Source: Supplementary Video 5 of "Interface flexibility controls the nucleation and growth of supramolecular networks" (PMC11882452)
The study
The authors build three-armed DNA tiles ("three-point stars", 3PS) from synthetic oligonucleotides and study how they assemble on a mica surface in buffer. Tiles attach to each other through weak stacking between the blunt ends of their arms. The authors vary arm length (short, 2 DNA turns; long, 2.5 turns) and the terminal bases (TATA, GCTA or GCGC, from weakest to strongest stacking).

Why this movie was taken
It is one of six high-speed atomic force microscopy (AFM) recordings, one per tile design; this one is the short tile with TATA ends. There are no cells and no fluorescent markers. Colour shows height: dark is the background surface (0 nm), bright is DNA (about 2 nm). Tile solution (about 6 nM for short tiles) is injected and imaged immediately in a low-disturbance tapping mode, at about 0.4 frames per second (256 × 256 pixels, 100 lines per second). It is a single panel; no clock or scale bar is visible in the frames supplied, and the exact duration is not stated.

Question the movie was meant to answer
How does the arrangement of these tiles on the surface change over time after injection?

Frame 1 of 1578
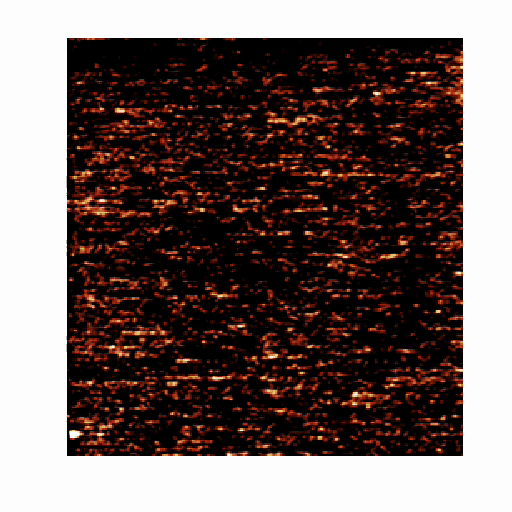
Each three-point star is a small, rigid-armed DNA tile whose double-helical arms end in blunt base pairs. Cations in the buffer probably bridge its phosphates to the negatively charged mica, holding it loosely enough to slide, rotate and detach. When two arm ends meet, their terminal bases can stack. One such contact is weak and breaks readily, so tiles can sample and correct many arrangements, and an ordered network should last only if several contacts, helped by crowding on the surface, hold each tile. In the companion recordings of short GCTA and GCGC stars, the same kind of bonding on mica builds honeycomb patches of fused hexagons. TATA ends stack most weakly of the set, so this recording tests whether short tiles with minimal end-to-end attraction organise at all, and into what.

At the start, the surface layer appears disordered and highly mobile. DNA-height signal is already scattered over most of the mica, so tiles have probably begun adsorbing, but it appears as short dashes along the scan lines, with no resolvable three-armed outlines or repeating pores. Tiles that move between successive line scans, within a frame lasting about 2.5 s, would produce this smearing; unstable tip tracking just after injection could contribute, so coverage cannot be judged reliably yet.

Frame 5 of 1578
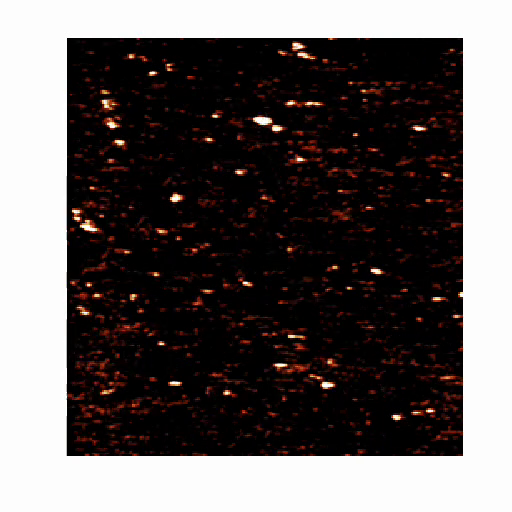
The surface now appears sparsely occupied, with isolated compact particles on mostly bare mica and no network. These spots reach or exceed the height expected of one DNA layer and span several neighbouring scan lines, so each stayed put while the tip crossed it. They could be tiles pinned at stickier sites, small clumps or contaminants; none shows three arms. The largest, some paired or in short rows, are probably aggregates, as nothing here shows blunt-end stacking between them.

The dense streaking was lost abruptly within a few frames (roughly 10 s), leaving only faint dashes. Mass desorption is unlikely just after injection, when tiles should be accumulating, so much of the first frame's streaking, which I had attributed to adsorbing tiles, was probably unstable tip tracking. Weakly held TATA tiles may still be diffusing too fast to be resolved, with too few neighbours to hold one another in place.

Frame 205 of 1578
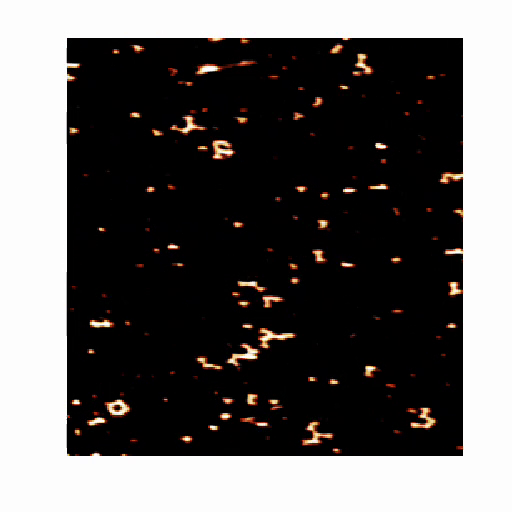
The tiles are now associating into small, open oligomers on still mostly bare mica. Over roughly 8 minutes, compact spots gave way to short zigzag chains, branched pieces and curled, partly closed loops, outlines expected when arms join end to end. A closed ring with a clear central pore had already formed by about 40 s. It stayed recognisable for about 2.5 minutes while the whole field drifted, and was carried out at the right edge, so its disappearance was not disassembly. By contrast, a second ring at the upper edge opened into an arc within about 30 s, and another now sits near the lower left edge. Rings are probably favoured because closure gives each member two stacked contacts, so breaking one does not free a tile. Six-sided rings predominate in the companion short stars, but tiles cannot be counted here.

The many remaining dots and dashes are probably single tiles or fragments moving during the scan. DNA-height area roughly doubles over the interval, from about 2% to 4% of the field, and clusters become more numerous, consistent with continuing adsorption, but none has become a lattice. My earlier suggestion that tiles were too sparse to hold one another was too strong: even TATA ends support small assemblies at low coverage.

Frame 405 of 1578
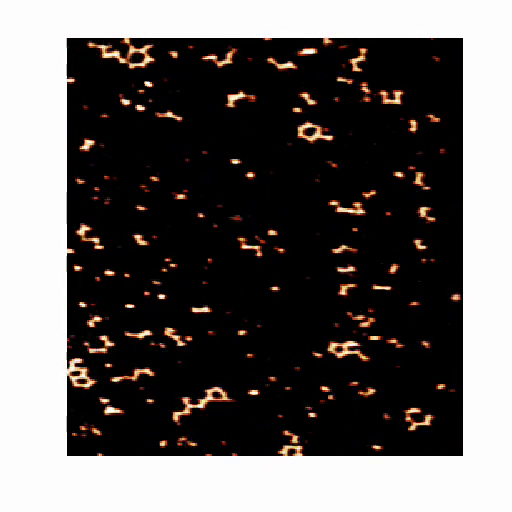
TATA tiles are now building larger oligomers and closing more rings, but individual contacts remain reversible. Over roughly 8 minutes, allowing for slow drift and one abrupt field shift early in the interval, the lower-left ring from the previous note opened within about 30 s into a branched chain and hook. It re-closed after about 90 s, opened again for about a minute, then closed for longer and is now a ring with a zigzag tail. Its broken ends stayed adsorbed side by side, which probably made re-pairing easy. A ring toward the top also seems to open into a branched arc and re-close within a few minutes, while another toward the bottom opens and stays gapped.

The ring-containing cluster below the middle of the field flickers open at first, then stays closed for about 4 minutes, as expected if several contacts must fail before it falls apart. Ring outlines differ in size: some look hexagonal, others smaller, suggesting that flexible tile arms or junctions tolerate different ring memberships. Fused rings at the edge, probably carried in by drift, resemble a lattice fragment. Many mobile dots and dashes remain, likely a reservoir of exchanging tiles, and most of the mica is still bare.

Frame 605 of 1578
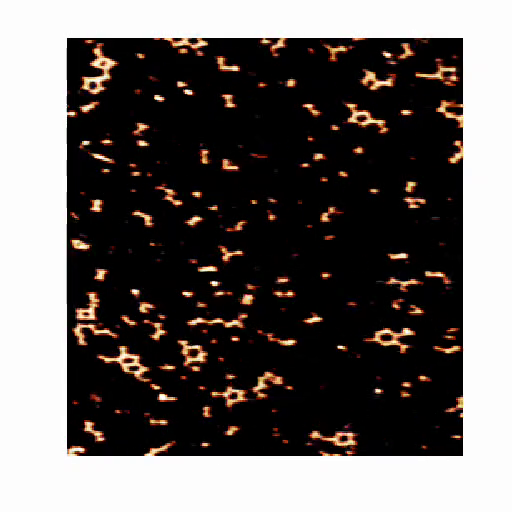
The TATA tiles are starting to share walls between rings, but these small patches grow and unravel within minutes instead of spreading as a lattice. Over about 8 minutes, allowing for drift and one abrupt field shift (so losses at the margins are not disassembly), a ring near the top edge grew into at least two fused rings. The pair that had entered from the edge appeared to lose its pores, then close again, and is still present. Another ring gained a neighbour, but within about 80 s that pair was replaced by an open chain. The zigzag-tailed ring seems to have opened, re-closed and later separated from its tail.

One ring in the upper field persisted throughout while its branches changed, consistent with closure protecting members better than dangling ends. Small, nearly four-sided outlines add to the evidence for flexible ring membership. DNA-height area rose steadily, from about 6% to 8% of the field, so tiles are still arriving; growth is probably held back both by this slow supply and by stacking contacts that break readily.

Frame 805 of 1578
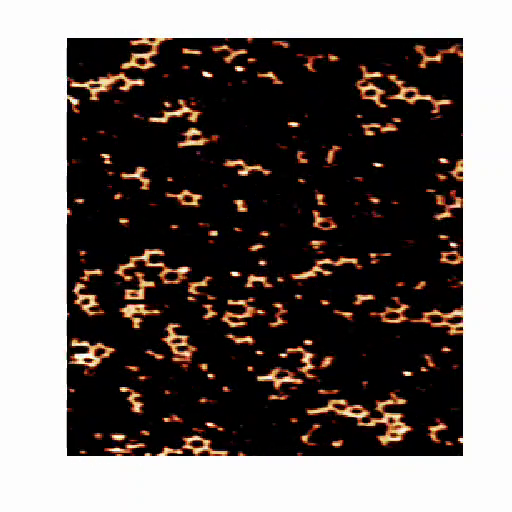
The TATA tiles are now holding together as larger fused-ring clusters, though the contacts inside them keep breaking and re-forming. A row of at least three rings at the top edge lasted several minutes before an abrupt field shift took it out of view; the same shift brought in part of the string of several rings now in the lower field. This weakens my earlier view that shared-wall patches unravel within minutes. Shared walls probably help because interior tiles can use all three arms.

Stability in the watched field remains local. A fused pair in the lower left lost one ring outline, regained it and remains part of the same cluster, while a neighbouring ring disappeared. Nearby, a compact patch opened into a looser chain bearing a ring. Nearly square rings recur beside outlines that look five- or six-sided, suggesting that flexible junctions tolerate several ring sizes.

At about 32 minutes, just before the shift, one frame shows a different, much denser surface, apparently another area of the same mica. DNA height covers about 23% of it, against 11% in the watched field, and extended honeycomb patches hold over 100 closed pores, against about 15. If it is the same sample, weak TATA stacking does not prevent local hexagonal order, and the sparse, irregular network in the watched field reflects its low tile density, perhaps from uneven adsorption or disturbance by repeated scanning.

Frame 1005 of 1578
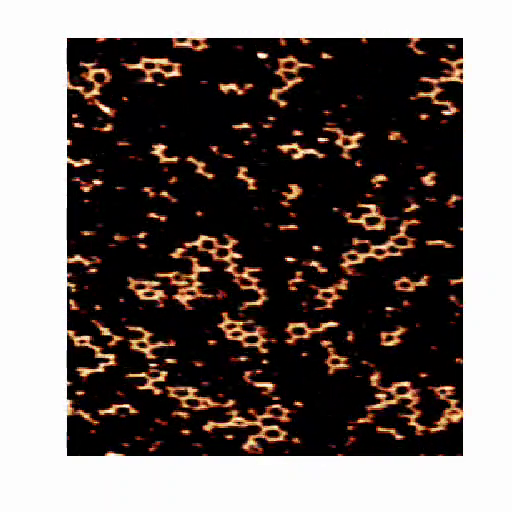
The TATA tiles are forming larger, longer-lived fused-ring clusters, although their boundaries keep remodelling. Allowing for drift, a two-ring core below the arch persisted through most of these 8 minutes, linked transiently to the arch's growing limb, then separated and gained a third ring. Losing that bridge while keeping the core fits the idea that shared walls and closed loops protect tiles better than single connections do.

Chains appear to be precursors of rings. To the right, a zigzag chain alternated between open and ringed forms before becoming a row of about four rings, probably as free arm ends found partners or captured mobile tiles. The reverse also seems possible: a compact patch of several rings near the bottom gave way within about 80 s to a long open loop, with two fused rings in that area later, though drift makes identity uncertain.

The small square near the arch was lost, while most clear pores now look five- or six-sided, perhaps because square rings strain the arms more. Clusters hold more DNA but remain irregular islands on largely bare mica.

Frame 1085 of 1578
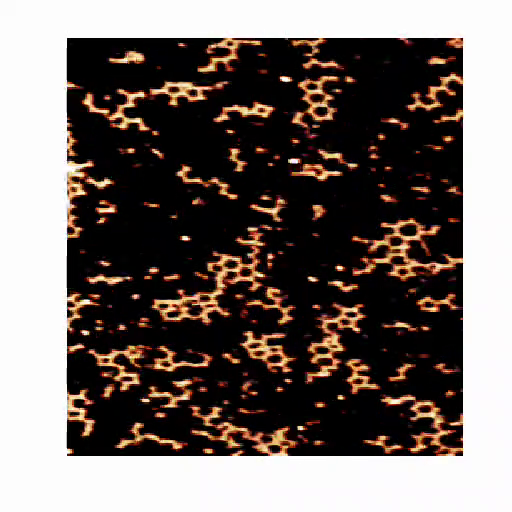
The TATA tiles are now coarsening by merging neighbouring clusters as well as adding single tiles, but the new joints are the first to fail. Over about 3 minutes, the right-hand row of rings and the separate ring above it linked and compacted into a patch of roughly five or six fused rings. Some of its outer walls then opened, leaving a smaller closed core with loose arms. Compaction probably lets dangling arm ends find partners, so more tiles use all three arms.

Nearby, isolated ringed pieces joined into a multi-ring strip, came apart, and partly rejoined: the upper two now form one zigzag strip with more fused rings, while the lowest piece stands apart. Transient bridging may therefore leave extra tiles behind, though capture of mobile tiles could explain this equally well. The three-ring row below the arch held throughout, supporting protection by shared walls, whereas a small lone ring opened into a short chain and the arch's outer limb broke away. Most mica remains bare.

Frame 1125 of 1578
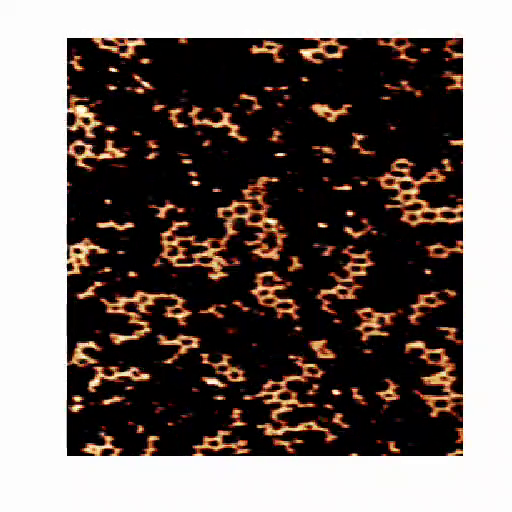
The TATA tiles are repeatedly testing the same joints, so neighbouring clusters fuse, part and fuse again while most of their ringed cores survive. Over about 100 s, allowing for an abrupt field shift near the end, two ringed pieces in the lower left joined, separated, then rejoined into a strip that is still connected, though some of its rings have opened. The ringed cluster left of the arch nearly lost its bridge and then regained it. Broken ends that stay adsorbed close together probably find each other again faster than new partners can diffuse in, so the new joints I called first to fail are also readily remade.

Even compact patches are not settled. On the right, the loosened core re-closed into about six fused rings, then within about 20 s appeared as a longer, bent string of similar or slightly greater ring number, suggesting re-pairing more than dissolution. The three-ring row below the arch persists, although its end ring flickers open. No common lattice has emerged.

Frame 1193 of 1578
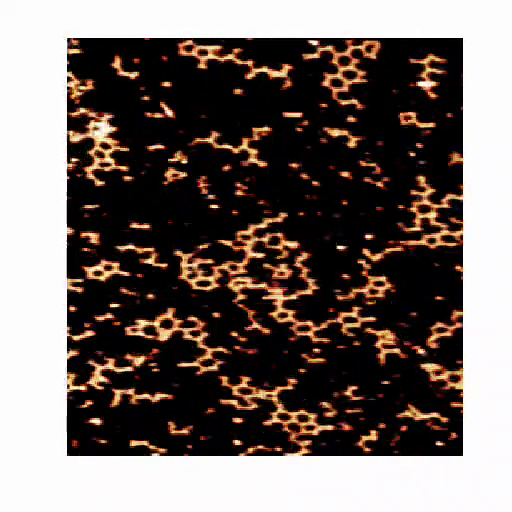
The TATA tiles are now linking clusters into a loose, branched network, but older cores are also being rearranged as new bridges form. Over nearly 3 minutes, allowing for drift, a single-ring piece in the lower left joined the end of the neighbouring strip and stayed attached for about the last minute. The nearby three-ring piece reshaped and became connected to the bottom cluster, which now has about four fused, mostly hexagon-like rings.

The three-ring row below the arch lost an end ring, leaving about two closed rings that connect the arch's side to ringed pieces on the right. Shared walls therefore slow loss without making a core permanent. Its exposed end probably opened and found other partners, though smearing there leaves the exact joints uncertain.

Small pieces remain least stable: one in the lower left went from rings to open chain, back to rings, then open again. The larger patch at the top partly entered with drift, so it is not all new growth. Connectivity has increased locally, but wide bare areas and irregular rings still argue against a common lattice.

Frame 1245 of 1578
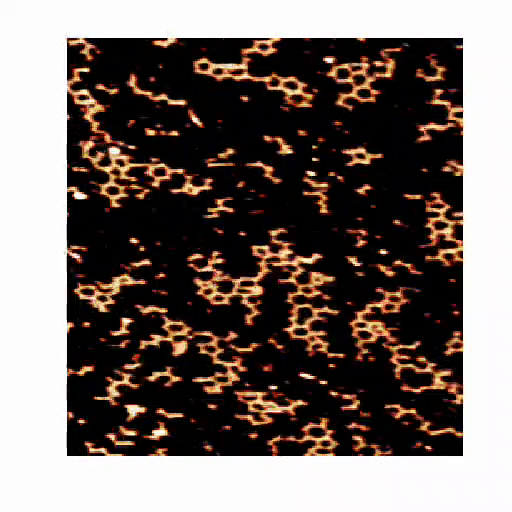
The TATA tiles are exchanging bridges more than extending the network: over about 2 minutes some clusters gained rings while recent links failed. At the top, the zigzag chain lost its connection to the two-ring piece; the detached part apparently closed a ring, grew to about three and rejoined. Separation therefore need not mean disassembly, since a fragment can keep recruiting mobile tiles or pairing its own free arms. Small ringed pieces also joined the left-edge cluster, although the chain above it partly entered with drift.

The arch has collapsed into a ringed left portion joined to a descending column of fused rings, now separated from the right-hand pieces after a brief apparent reconnection. The lower-left strip broke into small rings and open fragments, then only partly reassembled. The branched network I described was thus a transient arrangement of bridges. A large irregular pore at lower right may reflect a lost shared wall, and the rings still lack a common lattice.

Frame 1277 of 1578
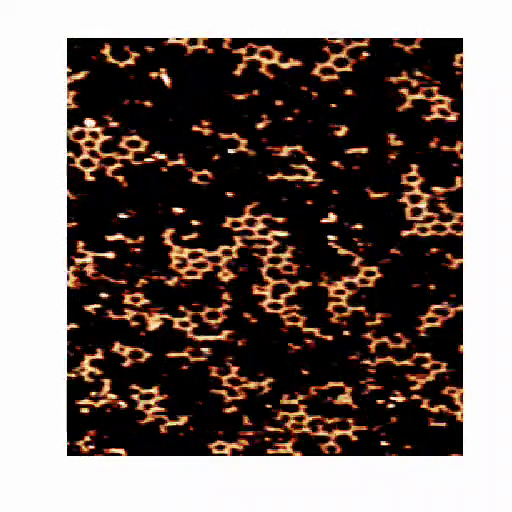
The TATA tiles are consolidating locally while longer connections keep failing. Over about 80 s, allowing for an abrupt field shift near the end, the ringed left part of the former arch changed from a loose group with a dangling tail into a tighter patch of several rings, still joined to the column. The tail gave way to a ring at the same edge, so its free arms probably found partners nearby, though capture of mobile tiles is equally possible. The column largely survived, with one enlarged pore that may reflect a lost wall.

The top chain again separated from the two-ring piece. The left-edge cluster kept a compact core of about four rings but shed its outer branch. In the lower left, fragments linked into a branched chain, now carrying rings, whereas the small ringed piece nearby opened. The large pore at lower right did not persist, so it was probably another short-lived strained configuration. New clusters at the right and bottom partly entered with the shift, so they are not clear evidence of growth.

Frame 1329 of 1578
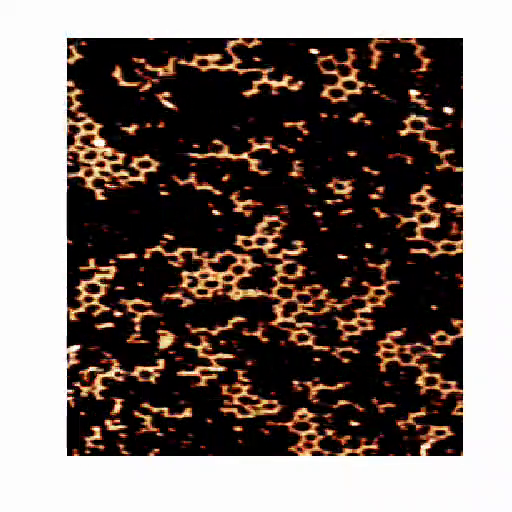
The TATA tiles are concentrating into fewer, denser ringed patches while thinly connected pieces nearby come apart. Over about 2 minutes, allowing for drift, the patch left of the column loosened and then re-closed, and its bridging piece folded in to give about seven or eight fused rings. The column also gained rings on its outer side and now nearly or actually touches the right-hand cluster. These gains probably come from neighbouring free arms pairing as well as from captured mobile tiles, since a concave edge offers an arriving tile more than one partner.

By contrast, the ringed chain in the lower left broke into open fragments, and the small piece below it opened, regained rings and opened again. Tiles released there could feed the patches, but that transfer cannot be followed. Density is not permanence: the cluster at the right edge compacted to about six rings, then lost walls late in the interval. The left-edge cluster appears larger, with its side ring lost and regained, though drift brought part of it into view.

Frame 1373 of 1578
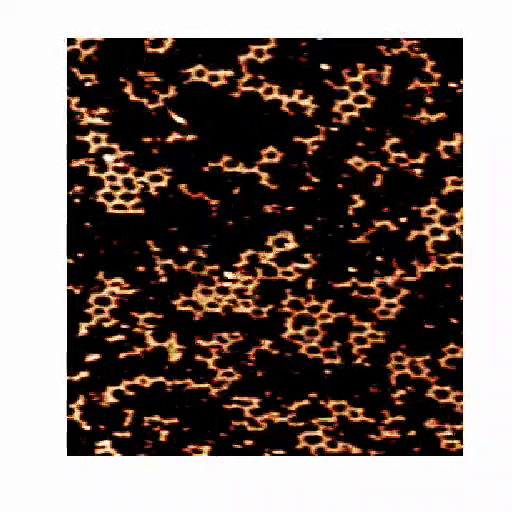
The TATA tiles are still rearranging their densest patches, showing that even fused rings can open and reseal within tens of seconds. Over nearly 2 minutes, allowing for drift, the central patch lost walls across its middle, so that its closed pores fell from about ten to five or six and two ringed halves stood apart above a shared lower row. It refilled, opened again, and is now a compact group with small, irregular pores. The halves stayed joined along that row, which probably held their broken arm ends close enough to pair again. This tempers my earlier picture of steady concentration into denser patches.

The left-edge cluster fared better: its multi-ring core lasted throughout while its side ring opened and re-closed, consistent with interior tiles having more partners than those at the rim. The column's link to the upper piece is now broken, although its own rings largely survive. The right-hand cluster briefly closed into a compact group, then divided into two pieces. At the top, the chain separated from the two-ring piece but carries more closed rings, while fragments in the lower left joined into a long chain. Growth and breakage remain closely matched: the field holds about 58 closed rings at both ends of the interval.

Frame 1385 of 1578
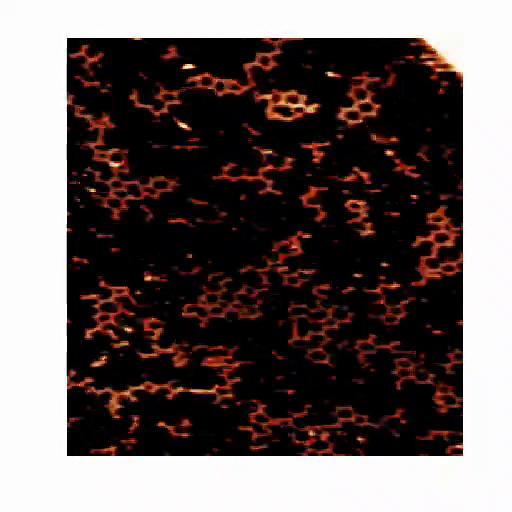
The TATA tiles are exchanging partners: over about 30 s, one joint fails while its freed pieces compact or bind elsewhere. At the top, the long chain lost its ringed end, which folded into a separate patch of about three rings within 5-10 s, probably by pairing free arms already close together. The remaining chain soon joined the neighbouring two-ring piece, restoring a link that had broken repeatedly.

Cluster edges are just as changeable. The upper-right cluster briefly gained an extra ring before returning to about three, and a lone ring above the column closed and was gone within about 10 s. The left-edge core, which I had singled out as faring better, lost several rings but kept its side ring, so interior contacts delay loss without preventing it.

The abrupt dimming of nearly all DNA coincides with a very tall object, probably an aggregate or debris, entering a corner and is probably a height-levelling effect; the surviving outlines argue against mass desorption, but make late wall losses uncertain.

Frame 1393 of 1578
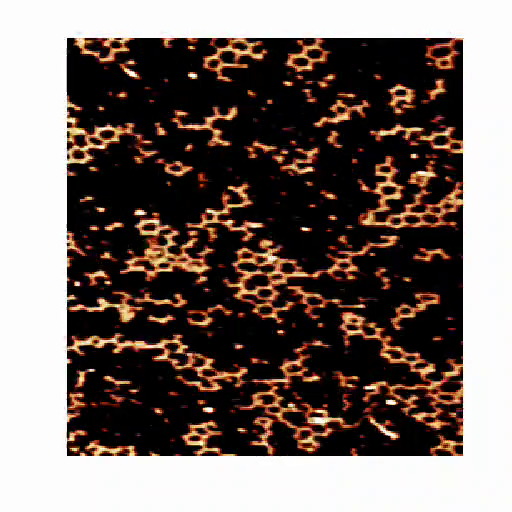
The TATA tiles are still exchanging contacts within seconds, and the assembly came through the dimming intact. Within about 10 s the outlines returned at normal height, with most pieces recognisable after an abrupt field shift, so levelling around the tall object explains the loss of signal and desorption does not. The newly visible row of rings at the right edge entered with that shift and is not growth.

The column next to the central patch now shows about five or six closed rings and a bridge to the piece on its right, though the earlier dimming may have hidden some walls. Within the last 5-10 s, an open hook at upper right and a short chain at left appear to have closed into rings, while a curved chain and an S-shaped piece broke up. In the lower left, the long chain linked with the neighbouring fragment into a ringed strip. Pieces lying close together probably re-pair faster than tiles could arrive from solution. The central patch remains irregular and partly smeared.

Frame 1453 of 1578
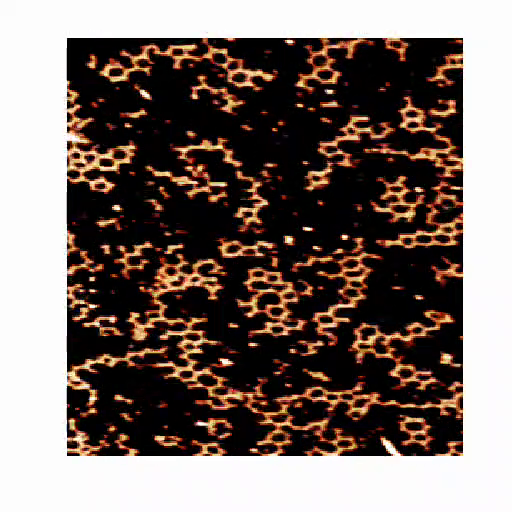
The TATA tiles are passing chain segments between clusters, so partners change while much of the assembled DNA stays on the surface. Over about 2.5 minutes, allowing for drift, the chain above the central patch lengthened until it reached the chain higher up, then parted at a different place. Its ringed base stayed behind while the upper chain ended longer, so segments were probably handed over at weak joints, though nearby mobile tiles could also have contributed.

The central patch resolved from its smeared state into a compact group of rings, then loosened again as it linked to the lower-left strip. To the right of the column, a small ringed piece grew into a second ladder of about four rings, but the bridge to the column was lost. The right-hand row and its branch briefly fused into a dense patch, then separated within about 50 s. At lower right, the ringed strip fragmented, leaving a two-ring piece. Connections are still relocating, with no common lattice.

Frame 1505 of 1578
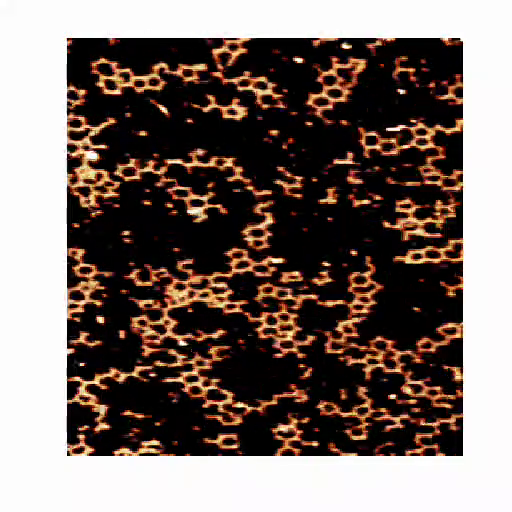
The TATA tiles are still trading parts between clusters, while closing rings slightly faster overall than they open them. Over about 2 minutes, allowing for drift, the chain above the central patch broke up, then re-formed as a longer arch that linked to the left-edge cluster. The cluster's side ring now appears to belong to the arch, with a narrow gap behind it. A joint probably formed on one side of that ring before the other side failed, though the cluster's smeared edge leaves this uncertain.

The column beside the central patch opened, then compacted into about six rings, and has since partly loosened around a tight core. At the top, a small patch of two or three fused rings opened briefly into a branched piece about 30 s into the interval, then re-closed within about 40 s and grew to a diagonal row of about four, probably by pairing its free arms or capturing mobile tiles. In contrast, the descending limb at upper right and the long connection near the bottom fragmented. Local order improves in places, and closed rings in the field rise from about 68 to 77, but wide bare areas and broken links still separate the clusters.

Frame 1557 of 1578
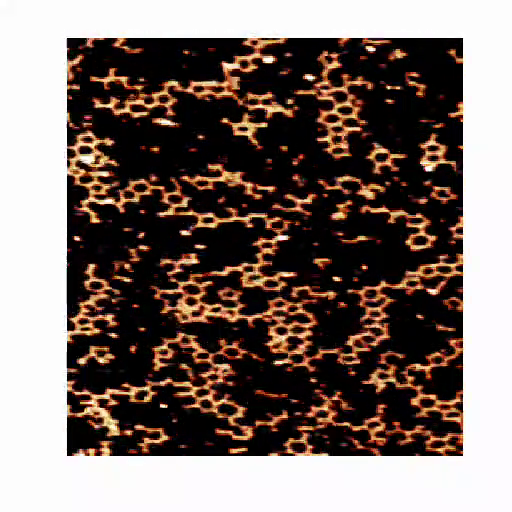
The TATA tiles are still gaining order in one patch while losing it in the next. Over about 2 minutes, allowing for drift, the diagonal row of about four rings near the top loosened into a chainlike form, compacted, then lengthened into a patch of about seven or eight fused, mostly hexagon-like rings. Loosening probably frees arms to re-pair in better-closed arrangements, with mobile tiles adding the rest. Meanwhile, the upper-right row broke into lone and paired rings, and the dense group below it was reduced to an open chain with a ring, mostly within the last 20 s or so.

Bridges also moved. The arch broke and a lower chain now spans part of its route, while the central patch parted from the lower-left strip but stayed joined to the column. To the column's right, the ladder kept its rings and became linked to the right-hand row. More hexagons share walls locally, yet no cluster has become a stable nucleus for a field-wide lattice.

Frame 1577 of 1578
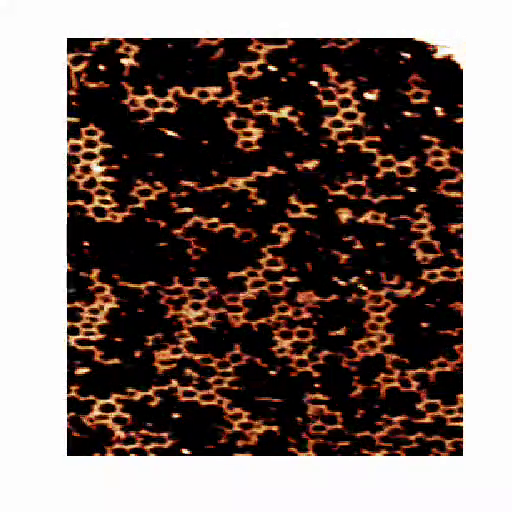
The TATA tiles are still trading rings for bridges as the recording ends. Over about 50 s, the hexagon-rich patch near the top, which had about eight fused rings, shrank to about five or six as its lower rings opened into a chain. The lone ring beside that end gained a second ring, briefly linked to the right-edge cluster, then ended up joined to the patch by that chain. Tiles freed from the rim probably supplied the bridge, though mobile tiles could have contributed.

Elsewhere, the small branched piece left of the patch closed into two or three rings and the left-edge cluster keeps a well-closed row, while the lower chain broke and the column loosened. A tall object entering the corner again dims the DNA, so late wall losses are uncertain.

Overall, short TATA tiles progressed from scattered particles to irregular, mostly hexagon-like ring clusters that keep remodelling. Their weak stacking evidently supports repeated re-pairing, but at this coverage produced no field-wide lattice.

